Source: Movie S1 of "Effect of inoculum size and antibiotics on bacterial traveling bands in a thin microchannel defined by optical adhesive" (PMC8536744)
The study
The authors load E. coli (strain ATCC 25922) into the inlet of a 4 µm high microfluidic channel, incubate the chip at 37 °C for hours without applied flow, and film an observation window midway along the channel. They test how the starting number of bacteria and antibiotics affect collective migration and swimming.

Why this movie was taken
It is an example of the raw video with the tracking drawn on it. Bacteria lie in a nearly two-dimensional layer, seen by phase contrast (40x objective, no fluorescence), where cells are darker than the background. Starting concentration 5×10^5 CFU/mL, filmed 6 h into incubation; no antibiotic is mentioned, so probably plain Mueller-Hinton broth. Recorded at 40 frames per s for 10 s; field 340 × 340 µm; clock in seconds at top left. Coloured marks and lines are software overlays: colours tell individual tracks apart and are not stated to encode speed. Red outlines probably mark detected cells, as in the paper's figures.

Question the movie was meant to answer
How do individual bacteria in the field move over 10 s, and how similar are their paths?

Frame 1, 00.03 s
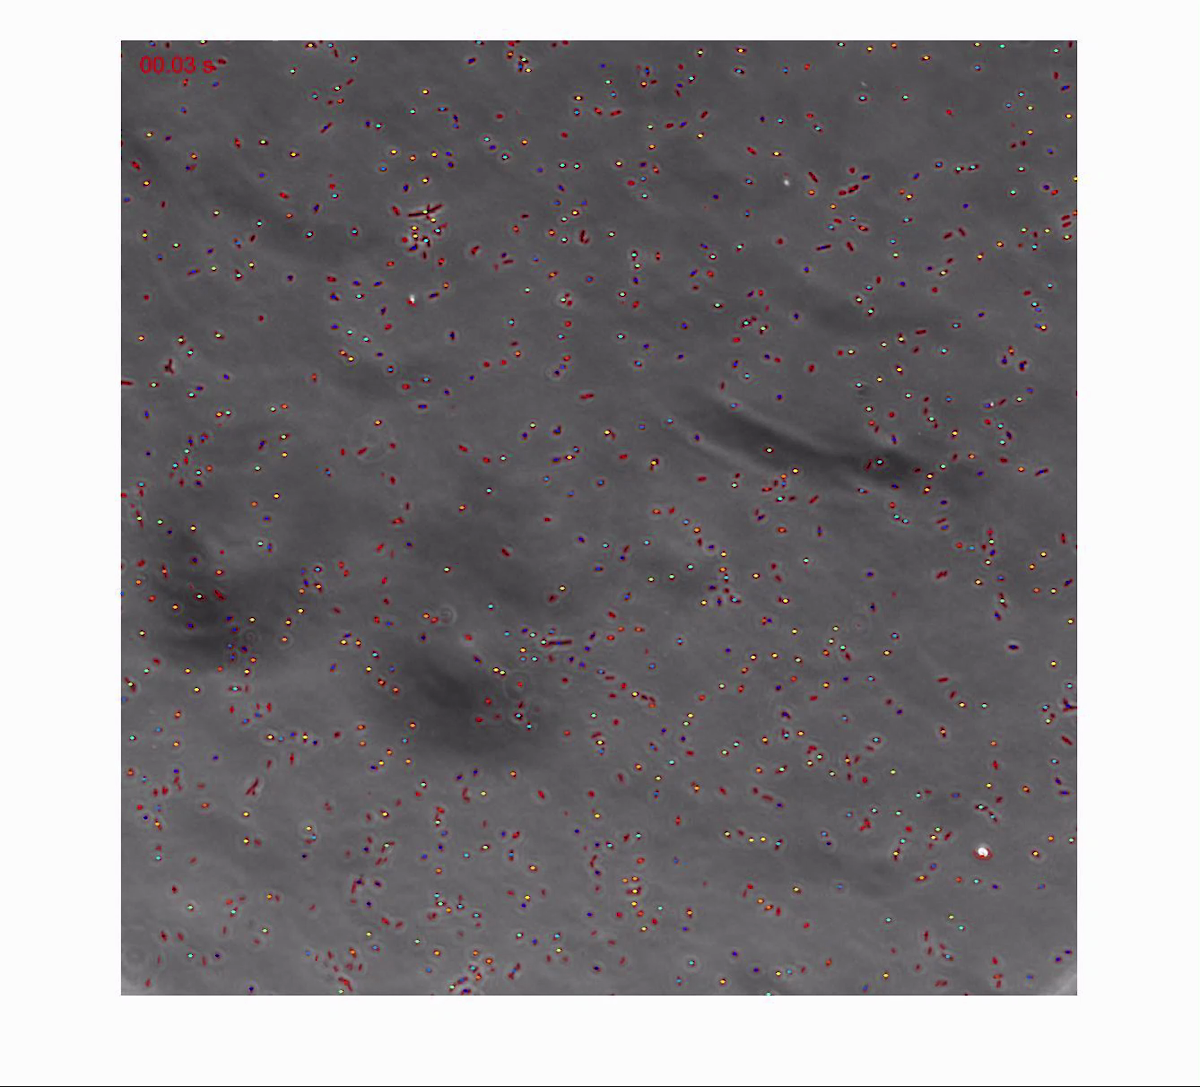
Each short dark rod is an *E. coli* cell confined in a channel only 4 µm high, little more than a cell's length, so most swimming is forced into the plane. *E. coli* normally swims by rotating helical flagella: bundled filaments drive a run, and motor reversal loosens the bundle, causing a tumble and a new heading. Chemoreceptors suppress tumbling when conditions improve. In other work, populations that consume nutrients or oxygen create gradients and follow them as traveling bands. Tracking for 10 s will test whether individuals here share a direction or wander independently, and which cells swim at all.

At 6 h the window is already well populated, with several hundred separate cells. At the loaded density, this volume (about 0.5 nL) would hold less than one bacterium on average, so the population here has risen more than a thousandfold. Growth, migration from the inlet, or probably both could explain this; one frame cannot separate them. The rods point in many directions and are spread widely, with a few small clusters and some end-to-end pairs that may be dividing. No sharp band front crosses the field. Tracks have not yet accumulated, so motility cannot be judged, and body orientation alone does not reveal swimming direction.

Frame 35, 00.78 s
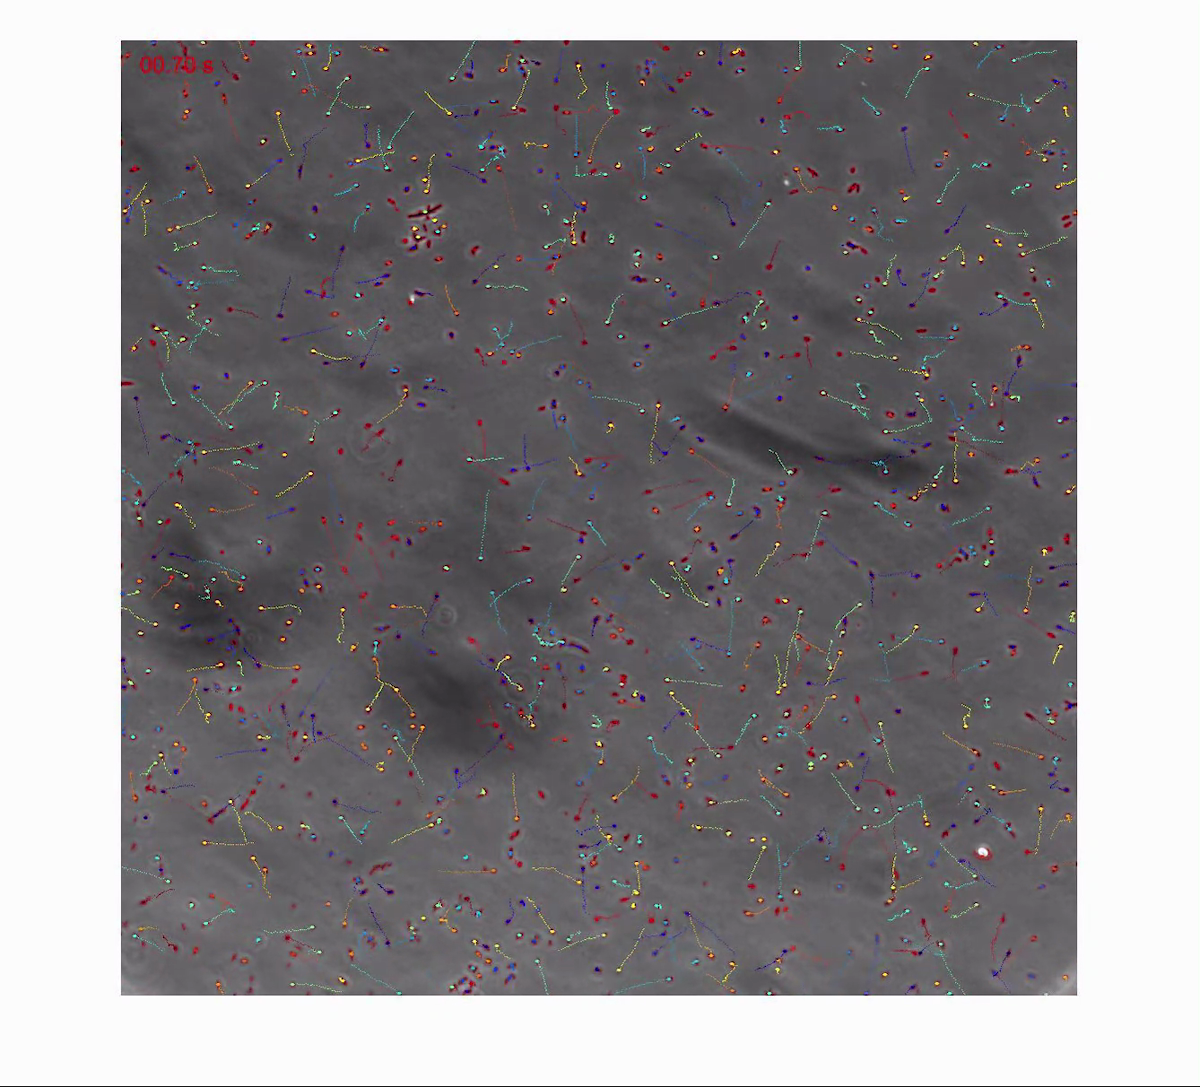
Many of the *E. coli* are swimming under their own power, and they are doing so independently. By an on-screen clock of about 00.70 s, many cells have left tracks roughly 10–25 µm long, implying speeds of very roughly 15–35 µm/s. Diffusion would move a cell only about a micrometre in this time. Neighbours head in different, even opposite, directions while others stay put, which argues against bulk flow as the main cause.

Many paths are nearly straight, as expected for runs driven by a bundled set of flagella. Others bend sharply, probably where cells tumble, though wall contacts, collisions or tracking swaps could look similar. Fine zigzags may reflect body wobble against the rotating bundle, or simply centroid error.

The small cluster with longer rods holds its place, so its cells are probably attached or non-motile. Short tracks elsewhere may only be newly started. No common heading is obvious, but a weak chemotactic bias could be hidden in this brief sample.

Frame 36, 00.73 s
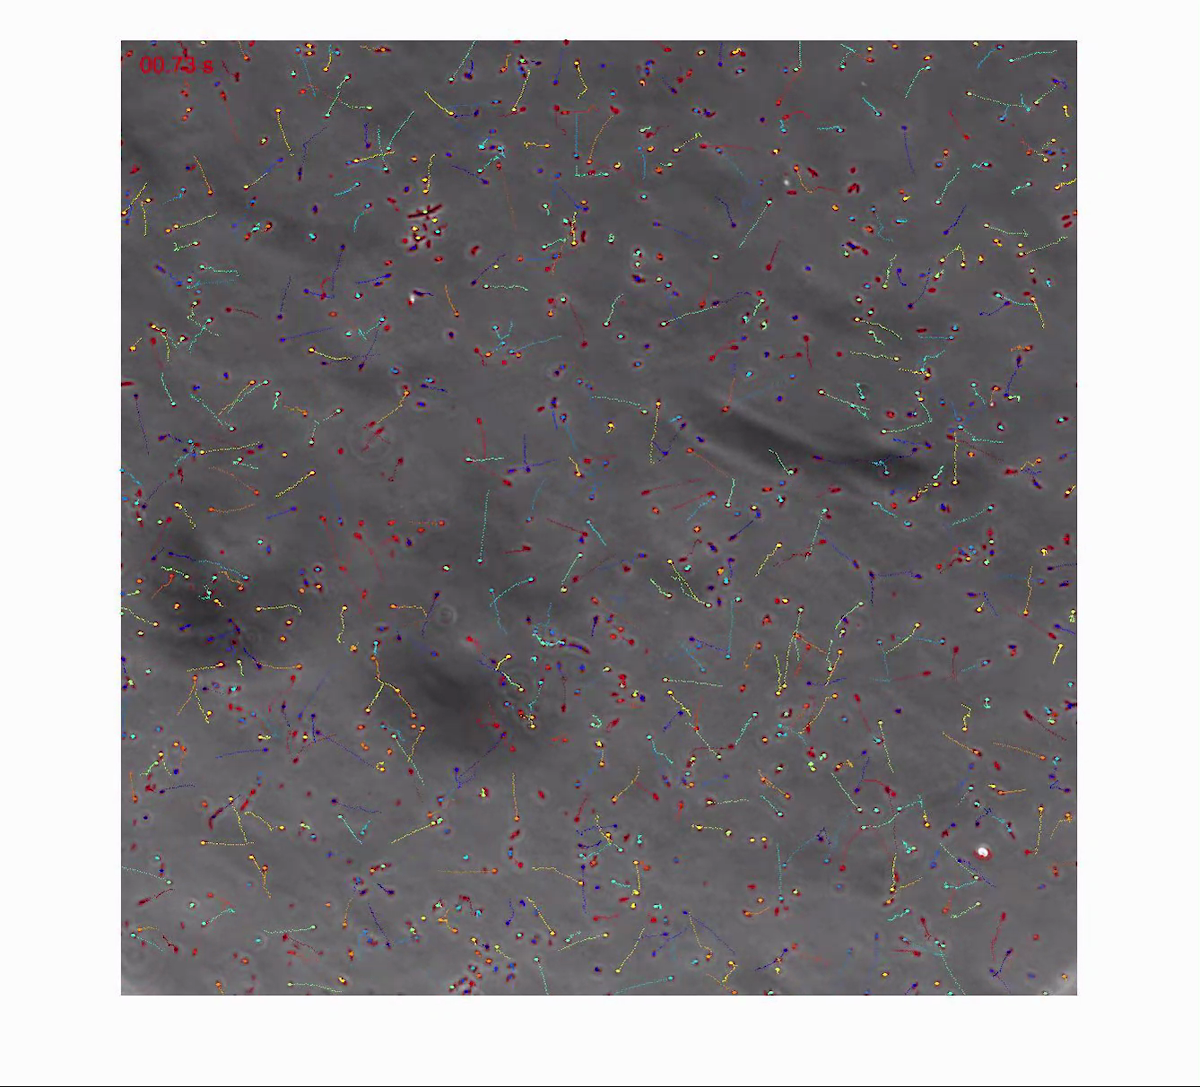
The swimmers keep running through a single 25 ms camera step. Several tracks lengthen slightly at the cell end.

At 15–35 µm/s, a cell should advance only about 0.4–0.9 µm per frame, less than its own length, matching the tiny advances seen here. In the area around the dark streak, some cells edge one way while near neighbours edge the opposite way, so each is still propelled by its own flagella rather than carried by a shared current. Many others show no clear displacement, though this interval is too short to call them non-motile.

Tumbles typically last around 0.1 s in other work, so one frame cannot capture a full reorientation, and no collective direction can be judged from it.

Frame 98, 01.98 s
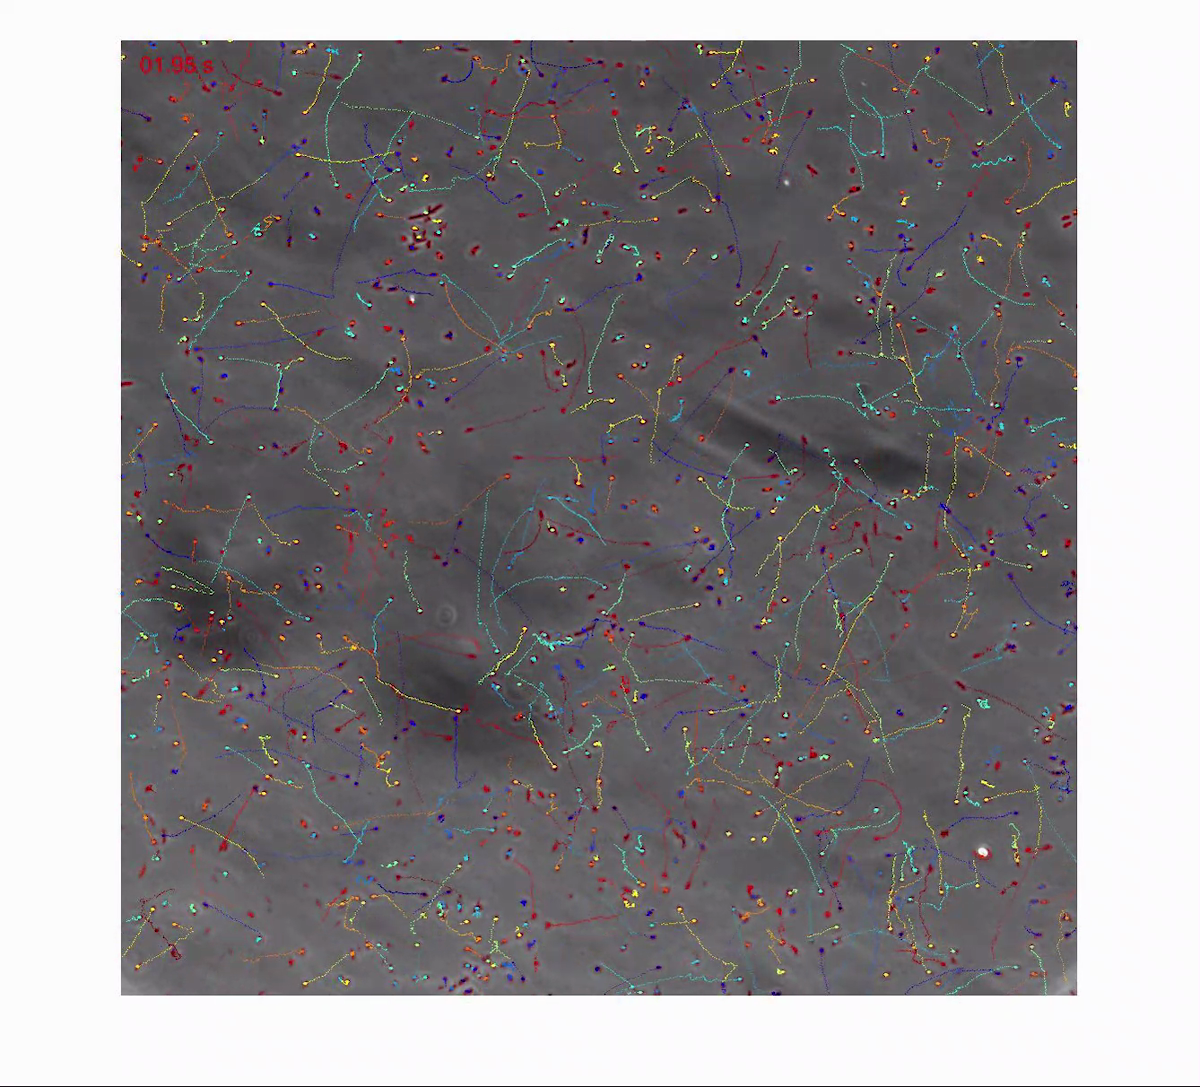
The swimming *E. coli* now cover distances at which their run-and-turn pattern becomes readable. Over 1.25 s many paths lengthen to roughly 30–60 µm, consistent with the earlier speed estimate, and still point every way, crossing freely. In other work runs average about 1 s, so many cells should have tumbled by now. The sharp bends between straighter stretches fit that, although collisions or swapped identities where paths cross could mimic some of them.

Other swimmers trace smooth arcs or hooks, which tumbles do not explain. Near a wall, the counter-rotating body and flagella feel uneven drag that turns the cell in a curve. In this 4 µm gap, cells nearer one wall probably curve, while opposing effects from both walls may partly cancel.

Cells making compact scribbles gain little net distance; they may be tethered, turning repeatedly or non-motile. The clustered longer rods remain in place. No shared heading has emerged.

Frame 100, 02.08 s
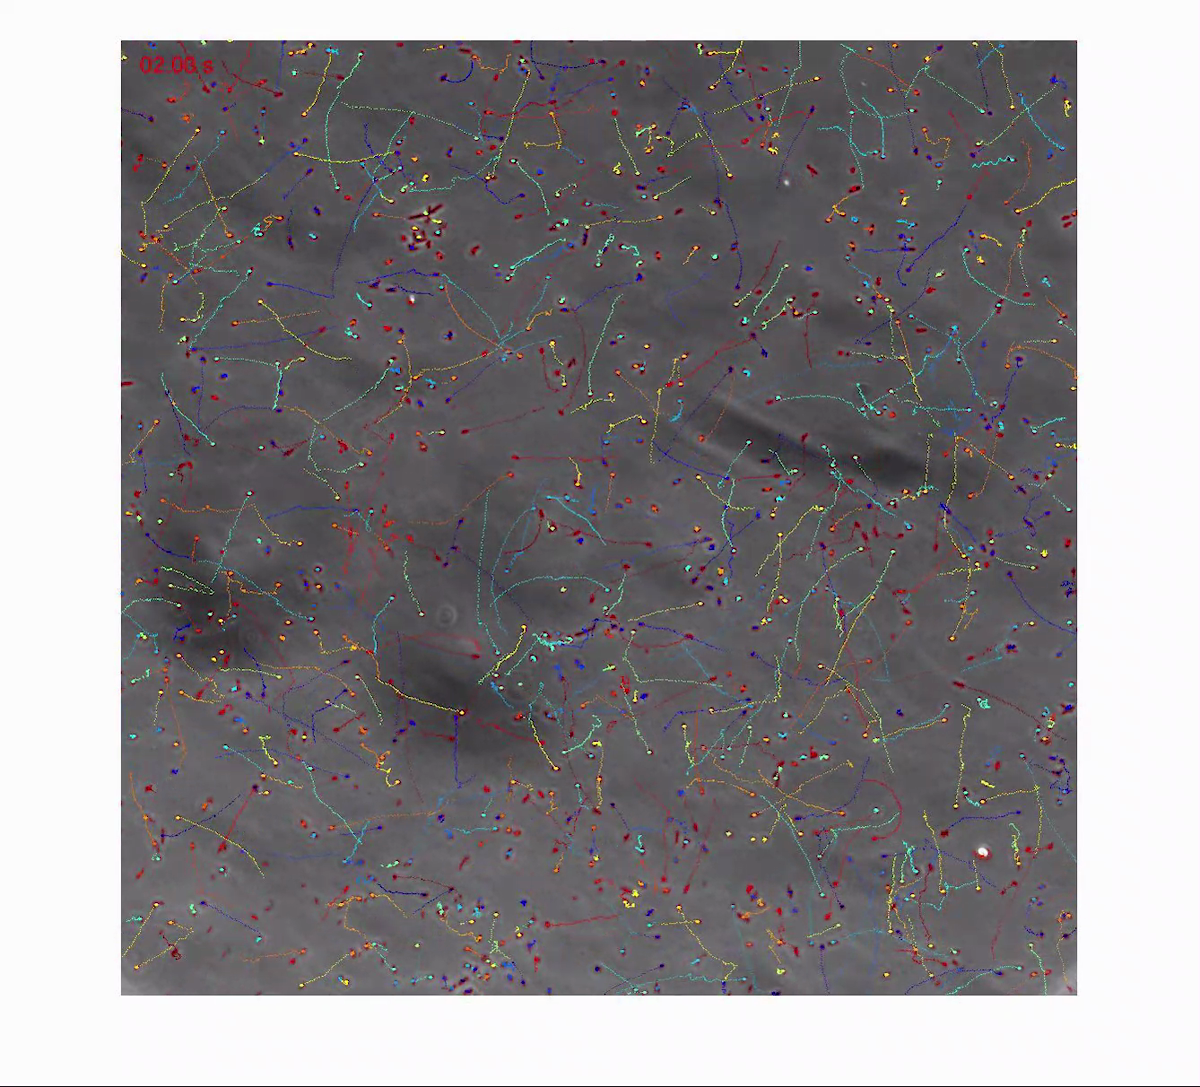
The swimming *E. coli* continue their existing runs, each adding one short step to its own path. The clearest movers advance about 1–2 µm, roughly a body length. The cell driving the long curved run across the dark patch in the lower half keeps its heading, while swimmers elsewhere step in the opposite direction. These advances fit the 50 ms gap between on-screen times of about 01.95 and 02.00 s, at 20–35 µm/s. Flagellar bundles therefore seem to be holding together in these cells, but the interval is too short to resolve a whole tumble.

Two other swimmers are closing on the same spot as that long-run cell: one comes down from the upper right, and one climbs straight up from below. The three are now within a few micrometres of each other, so from here their bodies and tracks can be confused.

A few paths vanish or shorten abruptly, including one among the crowded cells low in the field. Those cells probably were lost by detection or linking, perhaps by tilting or shifting in depth, so a missing track does not mean that swimming stopped. The clustered longer rods stay put, and no shared direction appears.

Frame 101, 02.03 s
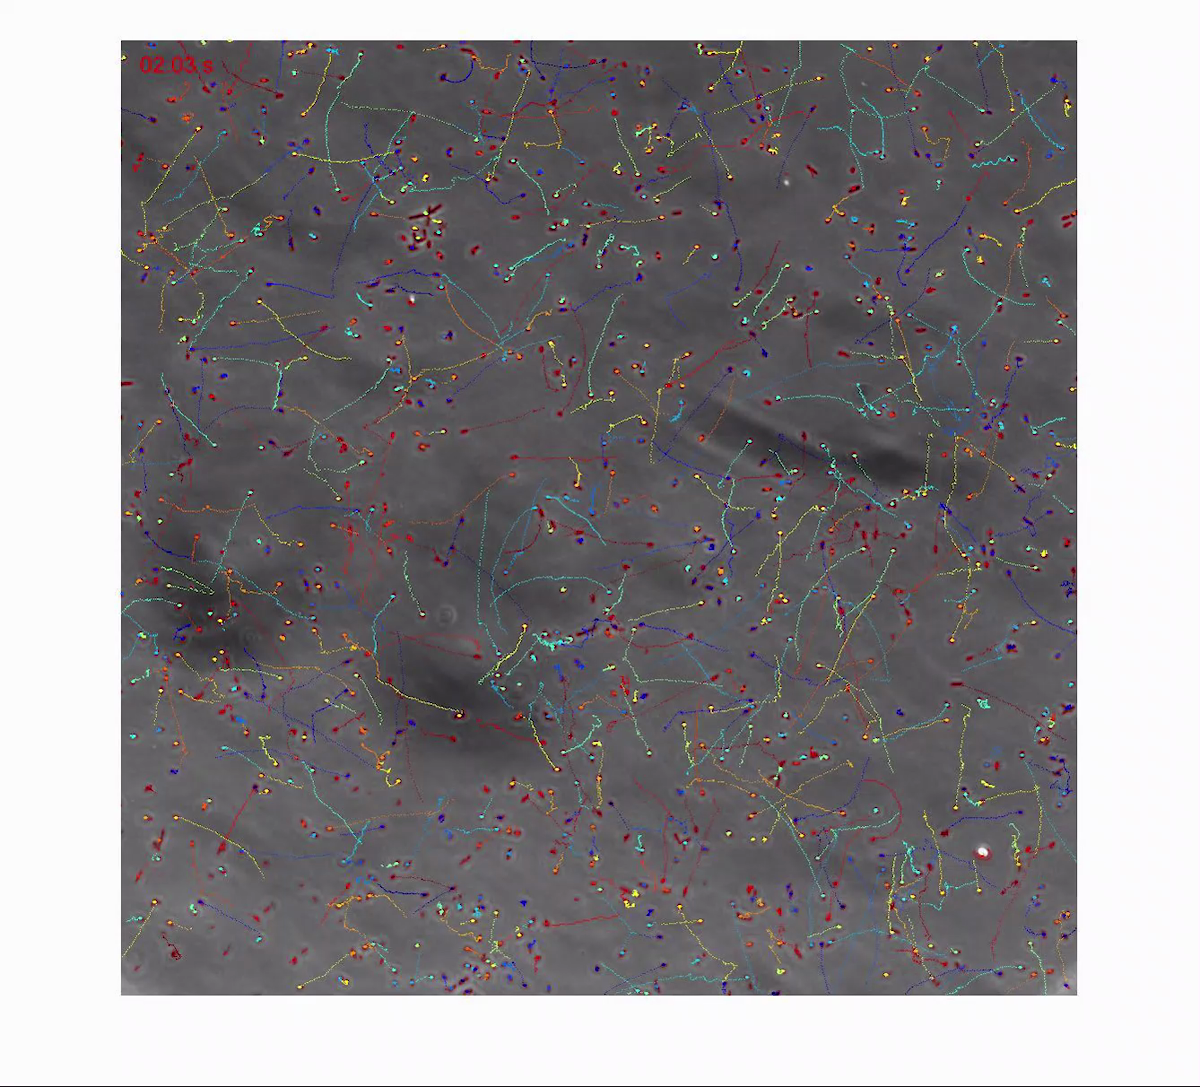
The swimming *E. coli* mostly carry on with the runs they were already making. Many movers advance by less than about 1 µm in their own directions, including those leaving the dark patch toward opposite sides, as one 25 ms camera step allows. Neighbours still step in unrelated directions, so there is still no sign of shared drift.

The cell on the long run across the dark patch seems to jump about 1 µm back and sideways, but this is best explained by an encounter. It, the swimmer coming down from the upper right and the one climbing from below have met, and their bodies merge into a single dark blob. The mark now sits on the blob rather than on one cell, so its shift does not show a motor reversal. The straight track of the climbing cell disappears in the same step because that cell is no longer seen separately.

The clustered longer rods remain in place.

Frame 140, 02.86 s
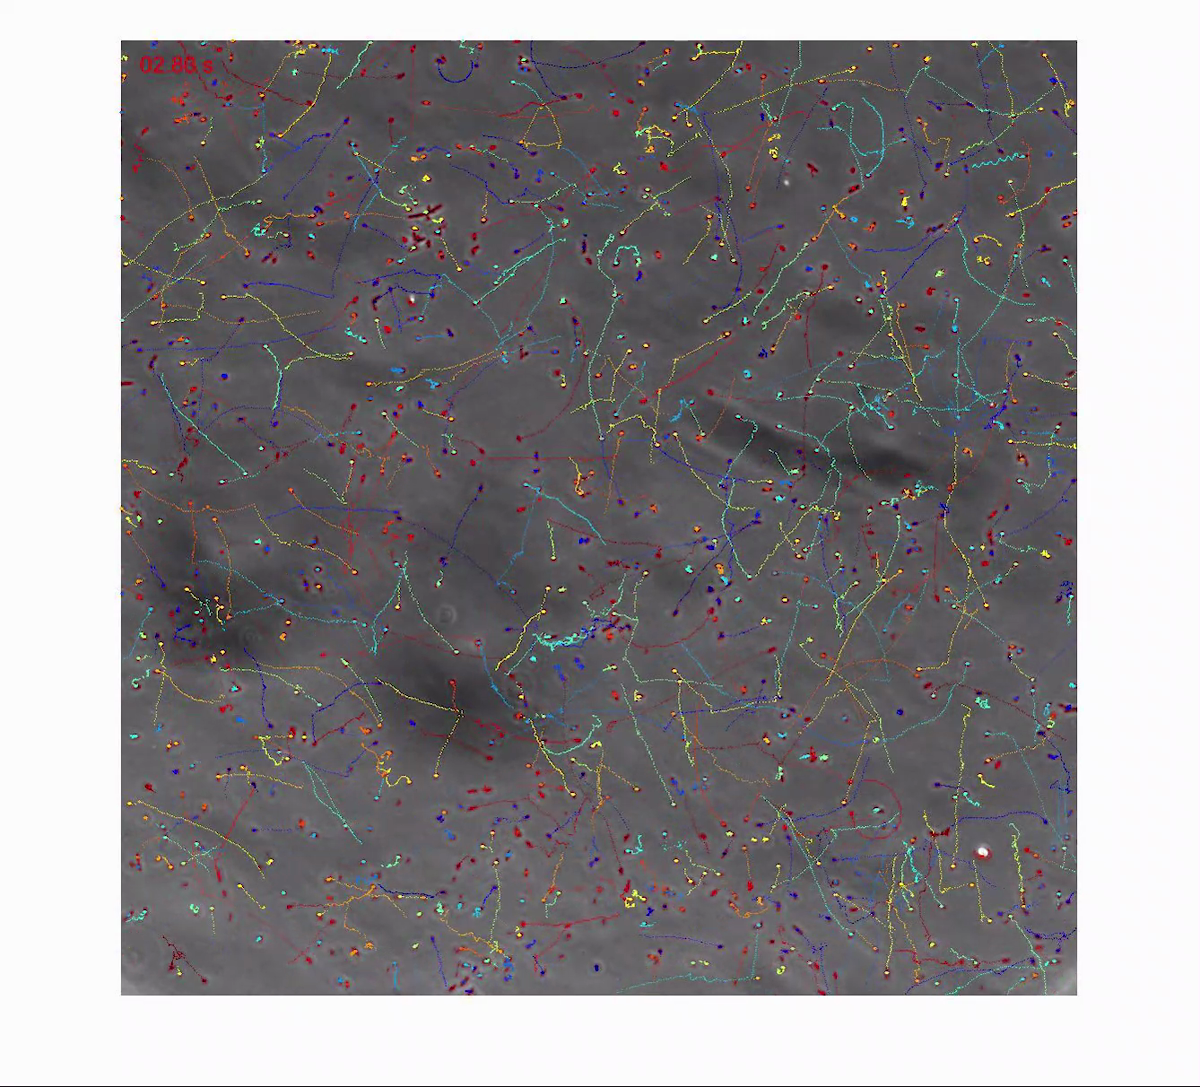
The swimming *E. coli* keep exploring by runs and turns, but the sharp corner in the dark patch is probably three cells passing one another rather than a tumble. After their bodies merged, three cells leave: one continues toward the lower right, one downward and slightly left, and one straight up. These match the headings of the three arrivals, and their speeds match too (roughly 20, 30 and 12–14 µm/s). Each cell most likely kept its run and its flagellar bundle while the track labels swapped, so the bent track joins two different swimmers. A collision that turned all three is possible but needs more coincidence. By the on-screen clock of about 02.80 s, the downward cell has gone roughly 24 µm.

Other cells hold their course; one near the left edge adds about 17 µm almost straight. Near the upper right, another extends a regularly wavy path while advancing slowly, which suggests body wobble against the rotating flagella better than random centroid error.

Several long tracks have vanished, so the surviving lines underrepresent cells that leave focus or break linkage. The clustered longer rods remain in place, and headings still show no common direction.

